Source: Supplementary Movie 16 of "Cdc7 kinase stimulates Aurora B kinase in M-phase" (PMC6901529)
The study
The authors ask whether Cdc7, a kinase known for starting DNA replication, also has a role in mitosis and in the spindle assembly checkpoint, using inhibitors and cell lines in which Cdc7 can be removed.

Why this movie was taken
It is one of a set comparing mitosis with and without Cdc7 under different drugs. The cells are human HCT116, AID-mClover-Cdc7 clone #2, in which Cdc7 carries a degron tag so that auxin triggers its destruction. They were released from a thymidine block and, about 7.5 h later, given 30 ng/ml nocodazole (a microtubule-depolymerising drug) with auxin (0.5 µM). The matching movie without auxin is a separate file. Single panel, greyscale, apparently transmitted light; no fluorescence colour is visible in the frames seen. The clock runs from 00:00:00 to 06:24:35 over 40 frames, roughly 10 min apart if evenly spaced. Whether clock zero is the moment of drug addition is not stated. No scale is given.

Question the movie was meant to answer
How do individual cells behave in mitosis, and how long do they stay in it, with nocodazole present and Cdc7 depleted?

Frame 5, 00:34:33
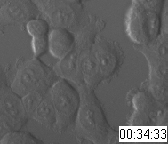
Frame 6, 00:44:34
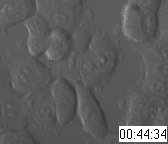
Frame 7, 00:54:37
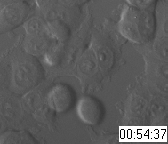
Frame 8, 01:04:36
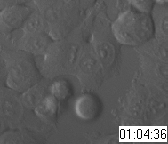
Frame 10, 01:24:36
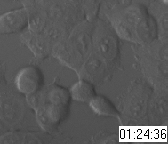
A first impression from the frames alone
Nocodazole-plus-auxin mitoses look ordinary in length and end in clean cleavage, not hurried or failed as simple checkpoint loss on a damaged spindle would predict. Frames: timed cells take about 20-40 min from visible contraction to cleavage and most give two apparent products (for example frames 6-10 and 16-18). Known: in other cells, removing a checkpoint protein such as Mad2 shortens mitosis below normal, and exit without a spindle usually gives one undivided or irregular cell. The earlier notes found this timing similar to drug-free movies of the clone. Inference: either spindles at this dose work nearly normally and only the checkpoint is off, or the drug acted weakly in this culture. The 10 min sampling cannot show a modest shortening, so this is a question about mechanism and not a contradiction.

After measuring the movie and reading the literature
Movie labelled nocodazole-plus-auxin behaves like undrugged cells
In the one movie said to show cells given a spindle poison and stripped of Cdc7, 8 of 8 cells that could be timed divided in two within about 20-40 minutes, like undrugged cells, although the paper's own graph puts this treatment at about 300 minutes, so the movie is probably a wrong file or a culture where the drug did not work.

No drug, spindle or chromosome marker is visible in these movies, so what follows separates what cells did from why.

Cells in nocodazole should round up and wait. In Movie 16 they do not. Eight mitoses can be followed from contraction to division, and 8 of 8 take about 20-40 min and form two bodies. Three others, already round at the start, divide within 25 min. From frame 29 the raised-cell signal is essentially gone. The first reader's timing is confirmed. 'Clean' cleavage is less secure: 2 of 11 daughter pairs press back together, so failed abscission is not excluded.

Movie 15, nocodazole without auxin, behaves as the drug should: 3 of 3 cells followed stay round for about 190 min or more, and raised area stays at 14-19%. Blob linking gives 12 runs of at least 200 min there and none in Movie 16. Three runs of at least 100 min in Movie 16 opposed my reading; located, they are daughters, a neighbour or an interphase edge. Drug-free Movies 17 and 18 resemble Movie 16; 5 of 5 cells timed in Movie 18 take 20-30 min.

On these movies alone, auxin might seem to abolish nocodazole arrest. The paper reports otherwise. Fig. 6e puts nocodazole plus auxin near 310-320 min, not different from nocodazole alone, with a lowest point near 50 min, and the text cites this movie for 'a little effect' of Cdc7 loss. The plot does contain a short tail, about four cells below 100 min, but 8 of 8 fast cells is not what it would supply.

My inference is that these cells were not under effective nocodazole (about 85%): a wrong or mislabelled file, or a weak drug in this dish. Nothing here separates the two. Thus the first reader's 'drug acted weakly' survives, while 'spindles nearly normal, checkpoint off' is unlikely: the nominal dose arrests the same clone, and nocodazole arrest largely resists even direct Aurora B inhibition.

The claim covers one field and eight cells. It does not challenge the published graph; it says this movie does not illustrate it and should not be used as evidence about Cdc7 and the checkpoint. I found no remark on the mismatch in the passages read. Checking the original microscope position log for Movies 13-18 would settle file identity; a repeat with tubulin and H2B labels from one drug dilution would settle the biology.

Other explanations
(1) Checkpoint lost while spindles work nearly normally at this dose (first reader's first branch), about 6%. For: short mitosis with a furrow. Against: Fig. 6e shows no auxin effect; the same nominal dose without auxin holds 3 of 3 followed cells for >=190 min, so it is not a near-harmless dose; published work shows nocodazole arrest largely survives Aurora B inhibition. Needed test (tubulin and DNA label) cannot be run.
(2) A fast minority of truly treated cells that happens to fill this field, about 6%. For: the low tail of the plot at about 50-150 min. Against: the tail is a handful of points, whereas 8 of 8 are fast here.
(3) Late drug action, about 2%. For: clock zero relative to drug is not stated. Against: 3 of 3 timed cells rounding after 2 h are still fast; Movie 15 fills with round cells by 35 min.
(4) Timing error, about 1%. Against: in lower cells A and B nucleoli vanish, the cell rounds, then two bodies form.
The first reader's second branch, 'the drug acted weakly in this culture', survives, with wrong file as an alternative it did not name.

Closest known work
Nearest: PMC6901529 (the source, opened). Same clone, dose and auxin; reports a long nocodazole arrest unchanged by auxin. Differs: Movie 16 shows none. What is left as new is only that this movie and Fig. 6e disagree.
PMC5929406 (opened, passages): nocodazole alone arrested cells about 19 h and with an Aurora B inhibitor still about 15 h; an MPS1 inhibitor prevented arrest. Differs: no Cdc7; MPS1 inhibition also shortened undrugged mitosis about 5-fold, unlike Movie 16.
PMC4728306 (opened, passages): weakening the checkpoint under microtubule drugs gives exit without chromosome segregation. Differs: 8 of 8 Movie 16 cells furrow into two bodies.
PMC5711930 (opened, passages): Aurora B inhibition during drug arrest causes slippage. Differs: other drugs and cells.
PMC4432279, PMC8657032, PMC3006339: search openings only, not opened. Four searches found no report of this mismatch.

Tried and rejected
Copied field: Movie 16 against the other five at matched frames, correlations <=0.33; this excludes only an identical crop at the same time. Hidden arrest: the 3 long runs in Movie 16 were located and are daughters, a neighbour or an interphase edge. Right-edge cell first suspected of a longer stay (raised in frames 15-20): frames 17-18 show a second body, and later frames a daughter flattening. Re-fusion of daughters: 2 of 11 pairs re-appose and binucleation cannot be settled; I did not count this in drug-free movies, so I cannot say it is normal. Swap with Movie 14: it holds a few round cells for about 4 h or more, near or above the paclitaxel-plus-auxin maximum of about 230 min, but they may be dying, so no swap is claimed. A script failed on a format error and was replaced by a check. Two unidentified folders could not be opened as movies and were not used. A chance calculation in a check is dropped because cells in one field are not independent.

